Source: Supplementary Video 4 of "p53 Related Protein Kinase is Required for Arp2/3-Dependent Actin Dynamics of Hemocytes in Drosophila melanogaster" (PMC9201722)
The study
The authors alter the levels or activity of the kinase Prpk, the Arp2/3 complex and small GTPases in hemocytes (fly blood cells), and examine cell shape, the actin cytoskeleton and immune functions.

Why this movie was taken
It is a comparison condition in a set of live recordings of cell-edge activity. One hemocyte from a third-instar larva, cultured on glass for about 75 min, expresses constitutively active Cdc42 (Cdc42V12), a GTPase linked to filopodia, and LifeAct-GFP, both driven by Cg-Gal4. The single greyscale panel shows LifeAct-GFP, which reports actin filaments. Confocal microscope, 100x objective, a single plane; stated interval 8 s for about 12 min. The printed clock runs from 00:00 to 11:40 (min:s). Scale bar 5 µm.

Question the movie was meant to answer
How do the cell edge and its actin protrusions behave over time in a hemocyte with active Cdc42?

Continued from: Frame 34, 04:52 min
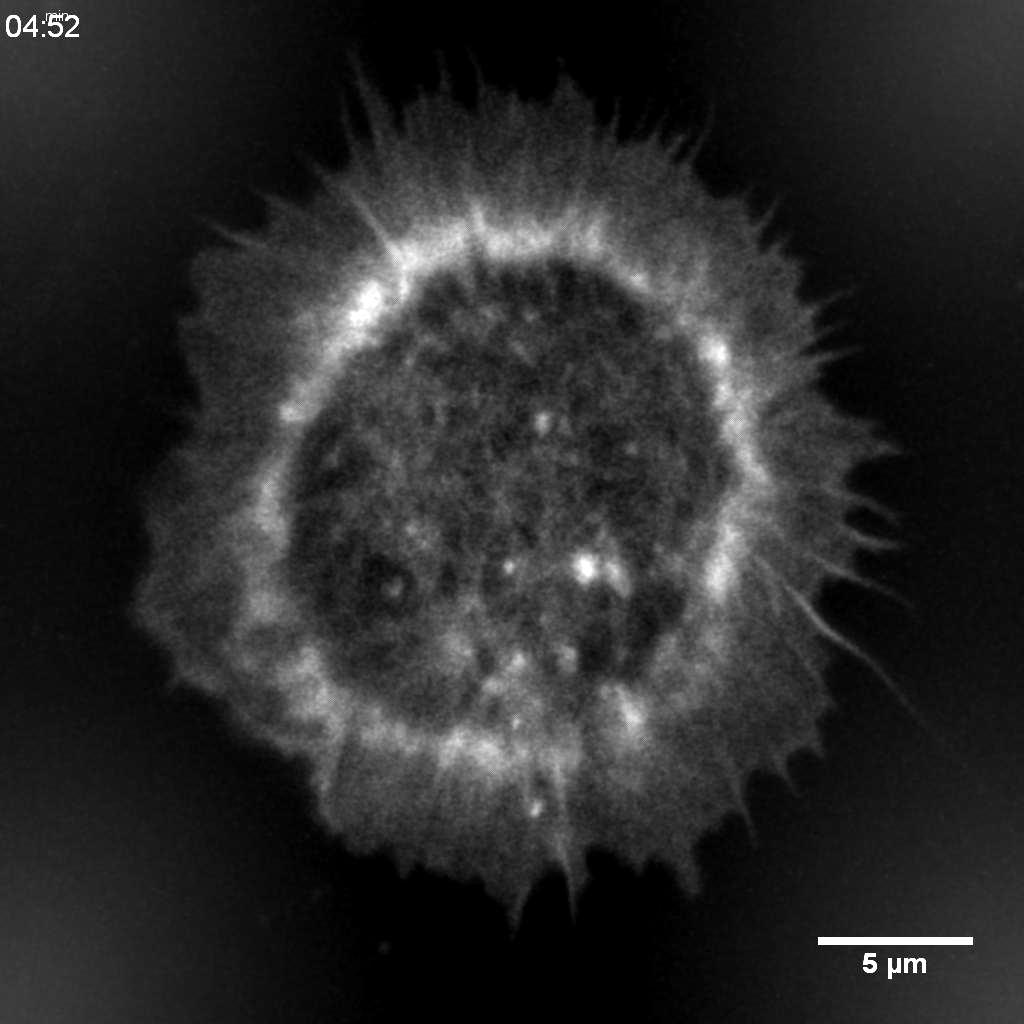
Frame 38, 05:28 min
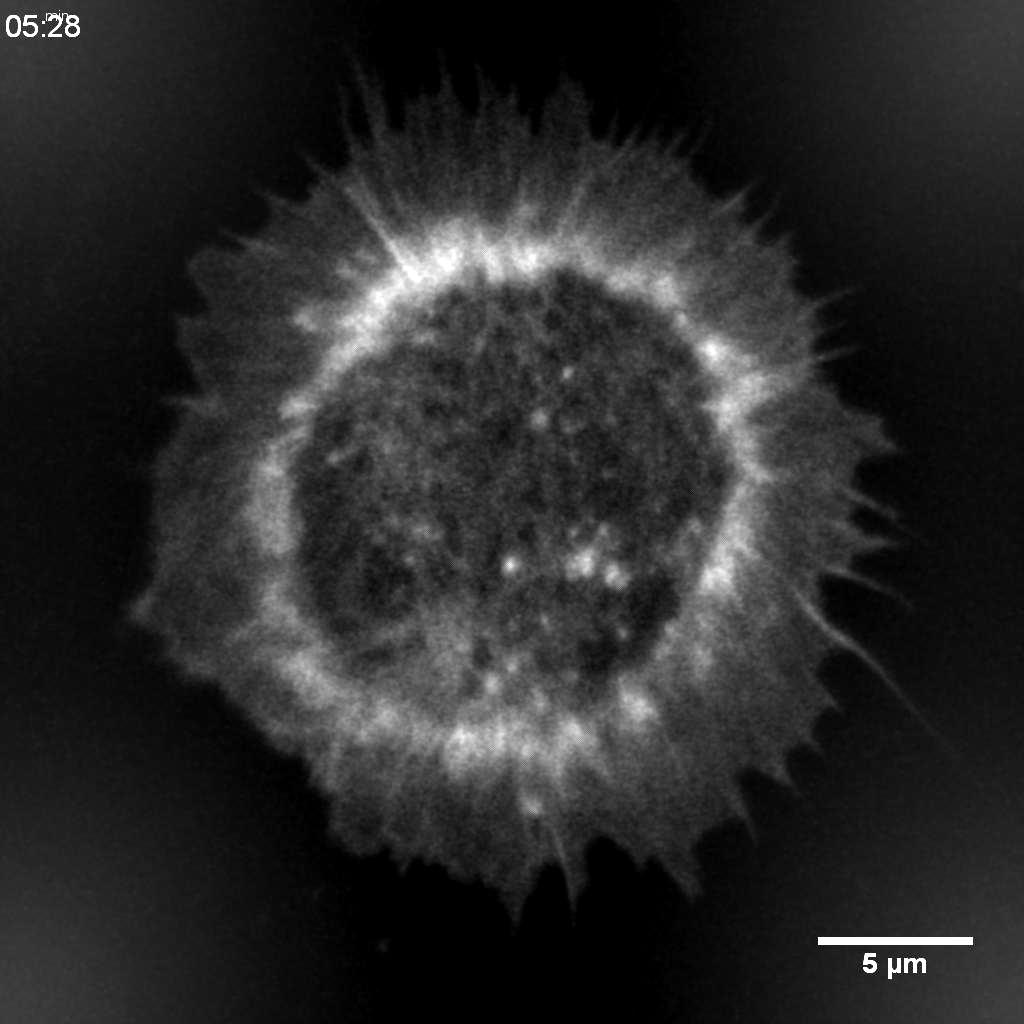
The hemocyte redistributes its radial bundles and continues to pull part of its ring inward without changing size. The rib recently built opposite the spiky margin loses most of its inner length while its spike tip stays in place, and the long filopodium's root also fades without visible shortening of the shaft. Local unbundling or severing near the ring could do this, so a spike probably does not need a continuous bright link to the ring to persist. Other ribs form or sharpen elsewhere, and short actin stubs grow from the ring's outer border on one arc, which argues against focus alone.

Opposite the spiky margin the ring's inner border moves about 0.5 µm toward the cell centre. Contraction or inward flow could do this; a change in the height at which the cell is cut could mimic it.

The lobe pauses and narrows to a point as the margin beside it withdraws by about 0.3 µm, perhaps because branched assembly there weakens while a small bundle holds the tip.

In the centre, the bright focus breaks into several dimmer puncta while a separate punctum beside it brightens. The haloed punctum fades within about 30 s, consistent with brief actin assembly at a vesicle, though it may have left the focal plane.

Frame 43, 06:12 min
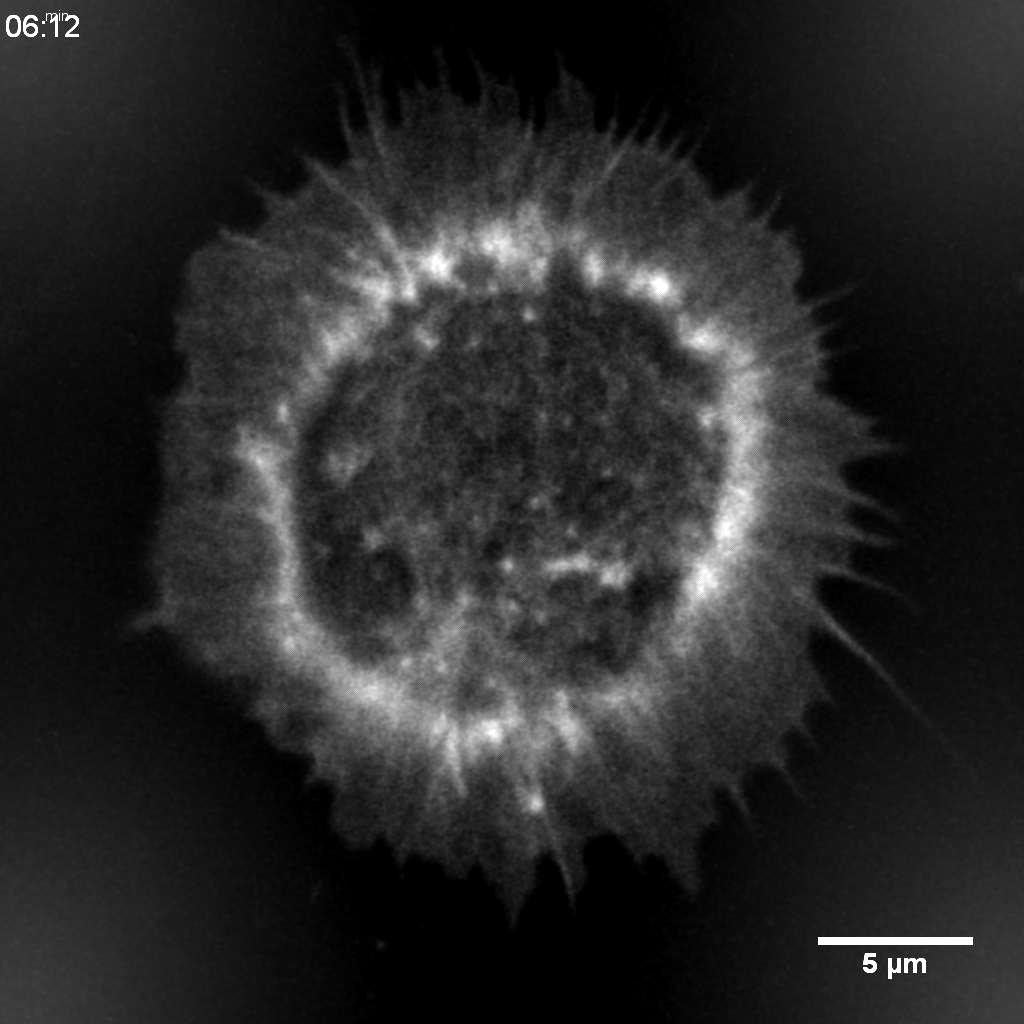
The hemocyte now carries its smooth protrusion onward, away from the long filopodium, toward the spiky margin. The sheet fills the shallow notch ahead and bulges there, while at the old pointed lobe it withdraws by nearly 1 µm and leaves a thin spike. A small bundle can therefore hold its tip while the surrounding network retreats, and the growing region itself shifts along the edge.

The ring reorganises differently on different sides. Behind the lobe, a wide diffuse stretch condenses into a narrow, smooth band, mostly in the first half of the interval. The arc on the spiky side breaks into separate foci, and a dark notch deepens between two of them. Opposite the spiky margin the ring continues to move inward, by a further 0.4 µm. Local compaction and disassembly could explain these differences, though uneven focus could contribute. A rib elsewhere now reaches farther toward a marginal spike, and the long filopodium keeps its shaft although its inner root stays faint.

In the centre, the split puncta join into a bar about 2.5 µm long while their neighbour dims. A hazy patch forms near the narrowed ring, possibly actin around a vesicle or a remodelling adhesion.

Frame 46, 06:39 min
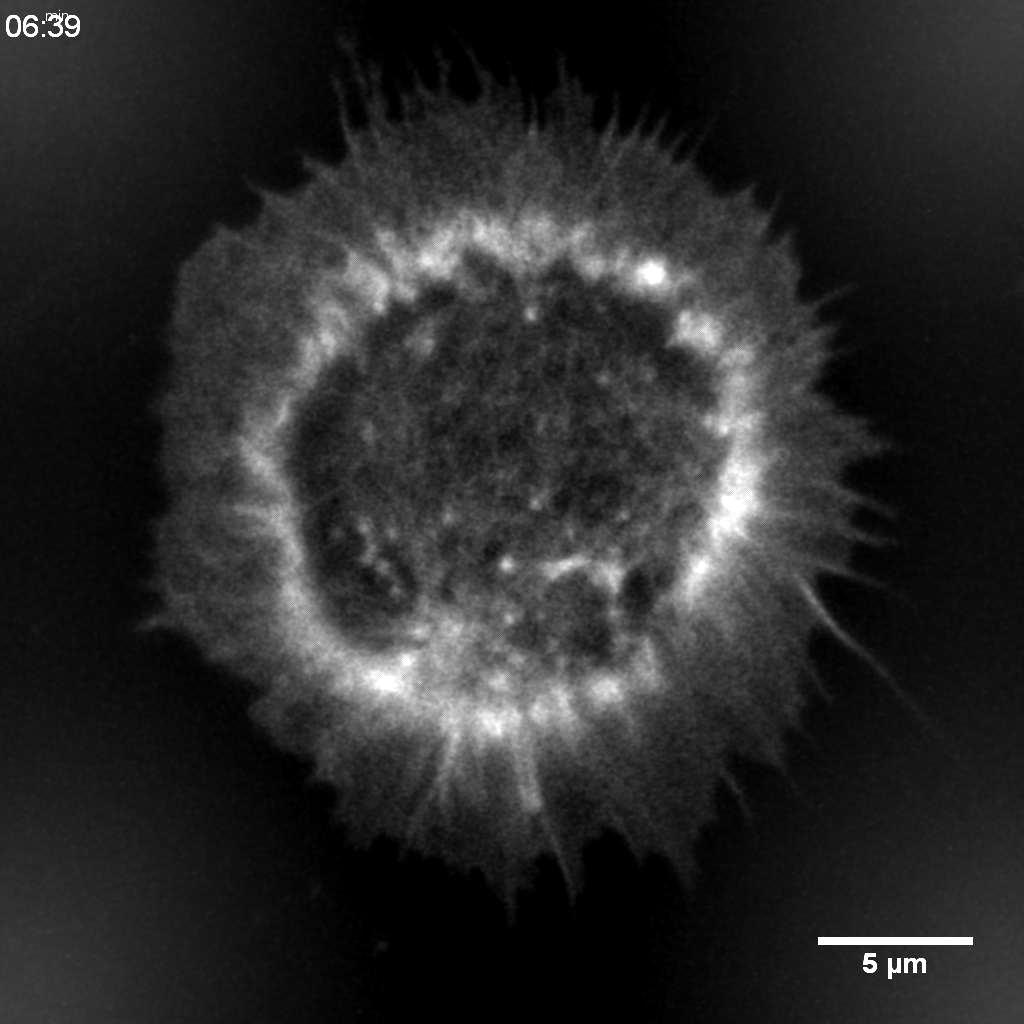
The hemocyte draws its ring sharply inward opposite the spiky margin, by roughly 0.7 to 1 µm in 27 s, while the outer spikes stay where they were. The sheet between ring and edge widens, its outer part dims, and the ring itself brightens. Inward flow or contraction compacting actin at the ring fits this; a local change in cell height could contribute, but the sheet on the other flanks does not dim.

As the ring retreats, radial bundles assemble behind it. A bright spot partway along a rib becomes joined to the ring by a continuous strand while the spot itself hardly moves, and a neighbouring rib strengthens. Meanwhile a long rib on the spiky side fades. The long filopodium's root brightens and extends inward again as its outermost shaft becomes harder to see, which could be retraction, thinning or a tilt out of the plane. The ring's earlier dark notch partly fills, while a gap widens on the arc near this filopodium.

In the centre, the hazy patch near the ring fades. In a dark pocket nearby, a row of puncta builds up steadily, perhaps actin assembling on vesicles. The bar bends at one end beside a darkening hollow, possibly bordering a vacuole.

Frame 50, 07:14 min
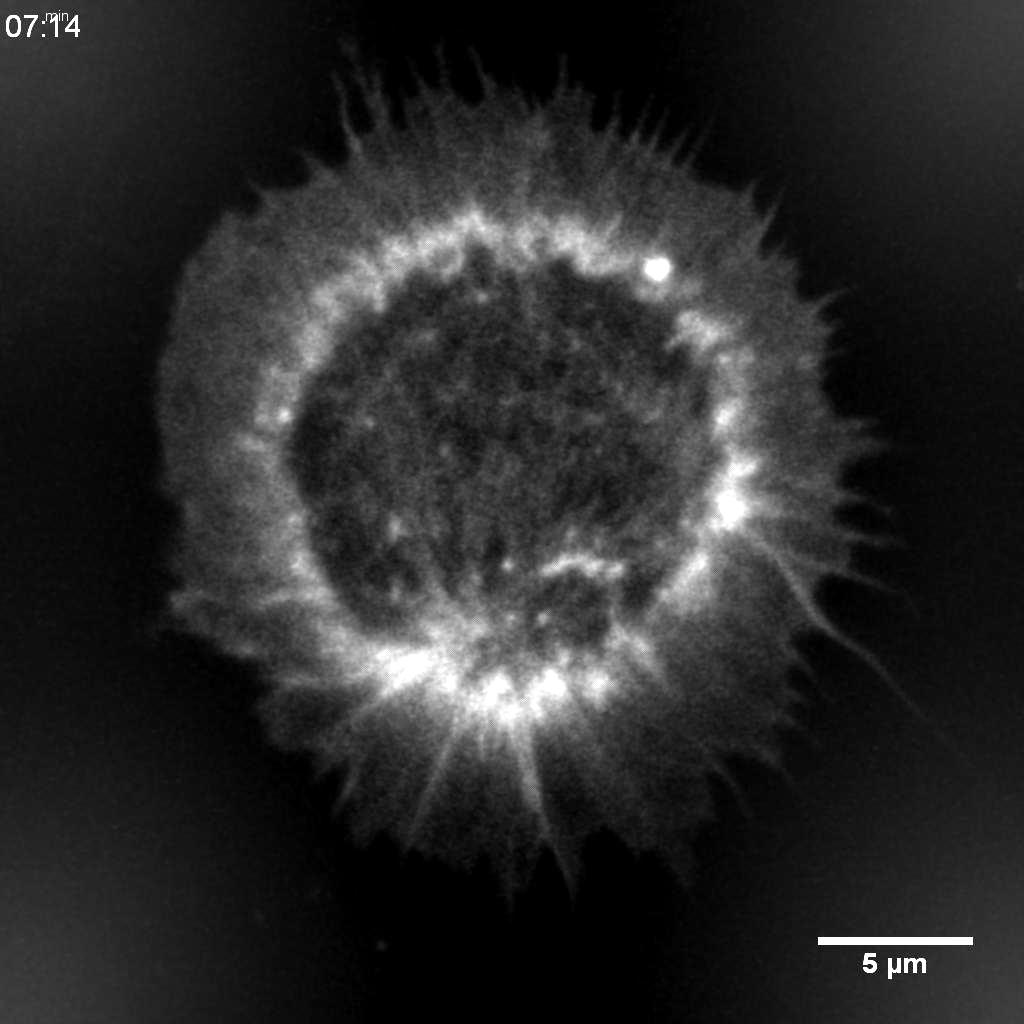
The hemocyte concentrates actin in the part of its ring that has moved inward, and thins the sheet outside it. Opposite the spiky margin the ring brightens by about 30% while the outer sheet loses about 30% of its signal, and several ribs sharpen between ring and margin. On the adjoining flank, the small spike and its margin withdraw by up to about 1 µm. Sheet texture on these flanks drifts inward at roughly 0.5 to 0.8 µm per minute, direct though rough evidence of retrograde movement; faster flow, such as the 3 µm per minute of embryonic hemocytes (PMC4398973), would be blurred because each image averages about 30 s. Myosin pulling is untested. The smooth lobe farther along stays rounded and pushes out slightly, so edge control remains local.

The long filopodium's root extends into a continuous curved strand reaching the ring, where actin condenses into a bright focus with radiating spurs. Its outer shaft is still visible, so the earlier dimming was probably thinning or tilt. Elsewhere, another ring focus becomes compact and rounder while the smooth band behind the lobe loosens.

In the centre, the row of puncta disperses, consistent with brief actin assembly on vesicles. The bar loses its bent end and the dark hollow beside it shrinks, weakening the idea of a stable actin-bordered vacuole, though focus may contribute.

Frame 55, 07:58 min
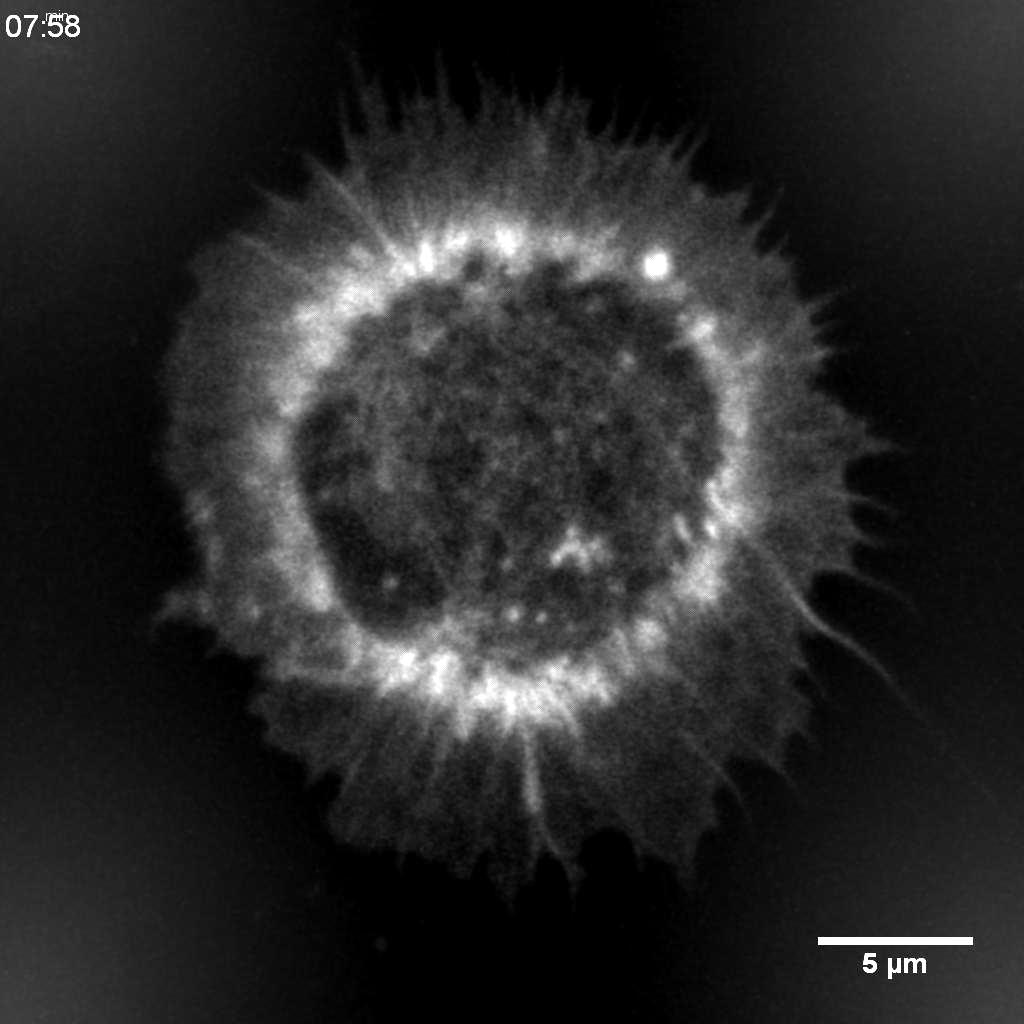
The hemocyte lets its smooth lobe sink back while spreading ring actin more evenly. The lobe's margin withdraws by about 0.5 to 0.9 µm. On the formerly spike-poor flank the margin also retreats, by up to about 1 µm, but leaves a bright, persistent spike, again fitting a small bundle that outlasts the sheet. The ring focus at the long filopodium's root disperses and the dense stretch beside the retracting flank thins, while the ring behind the lobe brightens. Local disassembly paired with renewed inflow could explain this. The filopodium keeps its shaft without that focus, so the focus is not needed to hold it.

Rib assembly moves too: two long bundles emerge progressively between the ring and the margin above the lobe, one aligned with a spike. Opposite the spiky margin most ribs fade, but the one running through the stationary bright spot stays strong, so a fixed site may stabilise it.

In the centre, the actin bar gradually shortens into a branched cluster. Short streaks appear just inside the ring near the filopodium, and a dark pocket on the opposite side becomes sharply outlined, perhaps a vacuole or a change in focus.

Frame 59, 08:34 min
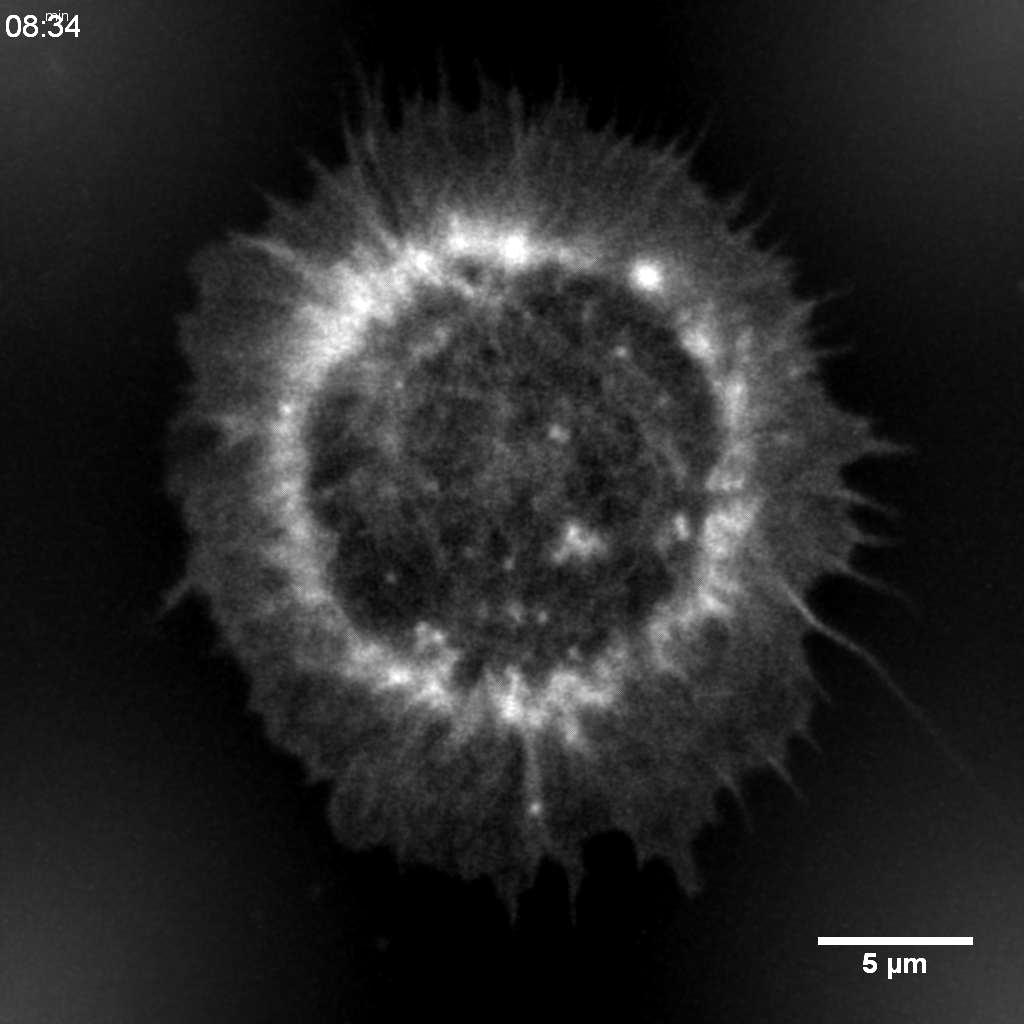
The hemocyte ends its smooth lobe and loosens its ring. The lobe's margin withdraws by a further 0.6 µm and becomes scalloped, and two ribs sharpen across it, so bundles reappear as sheet growth stops. Along the spiky margin and near the long filopodium, compact ring stretches break into separate foci and outward spurs. Opposite the spiky margin the ring dims as the outer sheet begins to recover its signal, and a notch opens there beside a clump that grows steadily into the cell centre. Local disassembly with uneven inflow could produce this.

One isolated bright focus drifts about 0.5 µm inward within 36 s; it may ride with inward flow, although a vesicle could move independently. Ribs fade beside the retracted flank, whose spike thins but persists. The filopodium's inner root fades as its outer shaft grows clearer, again separating the two.

In the centre, a new punctum brightens, paired puncta fade and a fine arc appears inside the ring. The dark pocket loses its sharp border, making a stable vacuole less likely, though focus may contribute.

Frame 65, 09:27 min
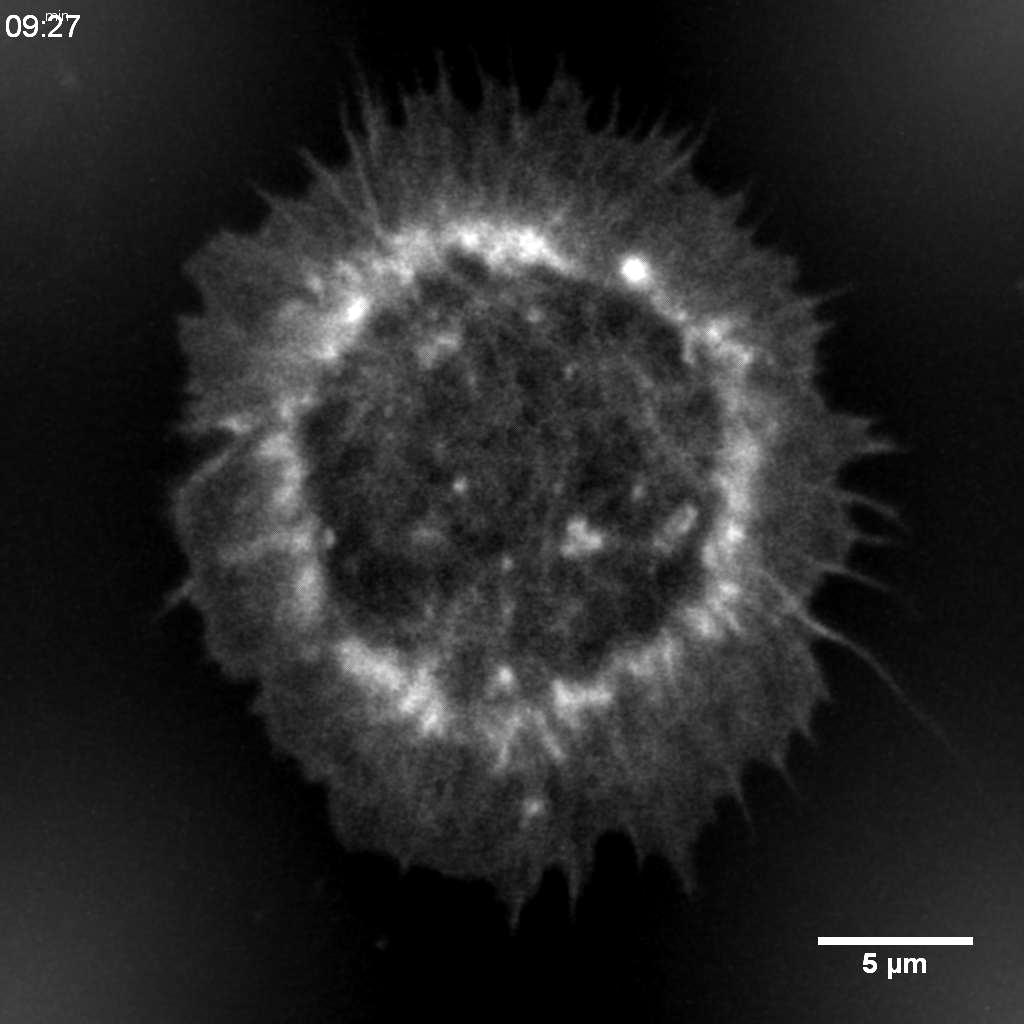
The hemocyte breaks its actin ring into shorter segments and relaxes it outward opposite the spiky margin, by about 0.7 µm, as the outer sheet there regains signal. Gaps separate a small focus and short diverging stubs. The rib there loses its bright link to the ring, while the punctum it ran through, the bright spot joined to the ring earlier, stays in place. A punctum simply riding retrograde flow should have moved inward, so it may be anchored, perhaps at an adhesion. The broad, diffuse ring stretch on the formerly spike-poor flank thins.

The isolated bright focus near the ring now shifts about 0.5 µm mostly along the ring, weakening my earlier use of its drift as evidence for inward flow.

On the formerly spike-poor flank, a slanting strand comes to border a small sheet lobe beside a deepening notch, perhaps a bundle or folded edge. The filopodium's root extends inward again.

In the centre, the clump growing inward disperses, while the puncta near the ring elongate into a bar and a separate punctum appears and persists, consistent with independent vesicular or adhesive actin.

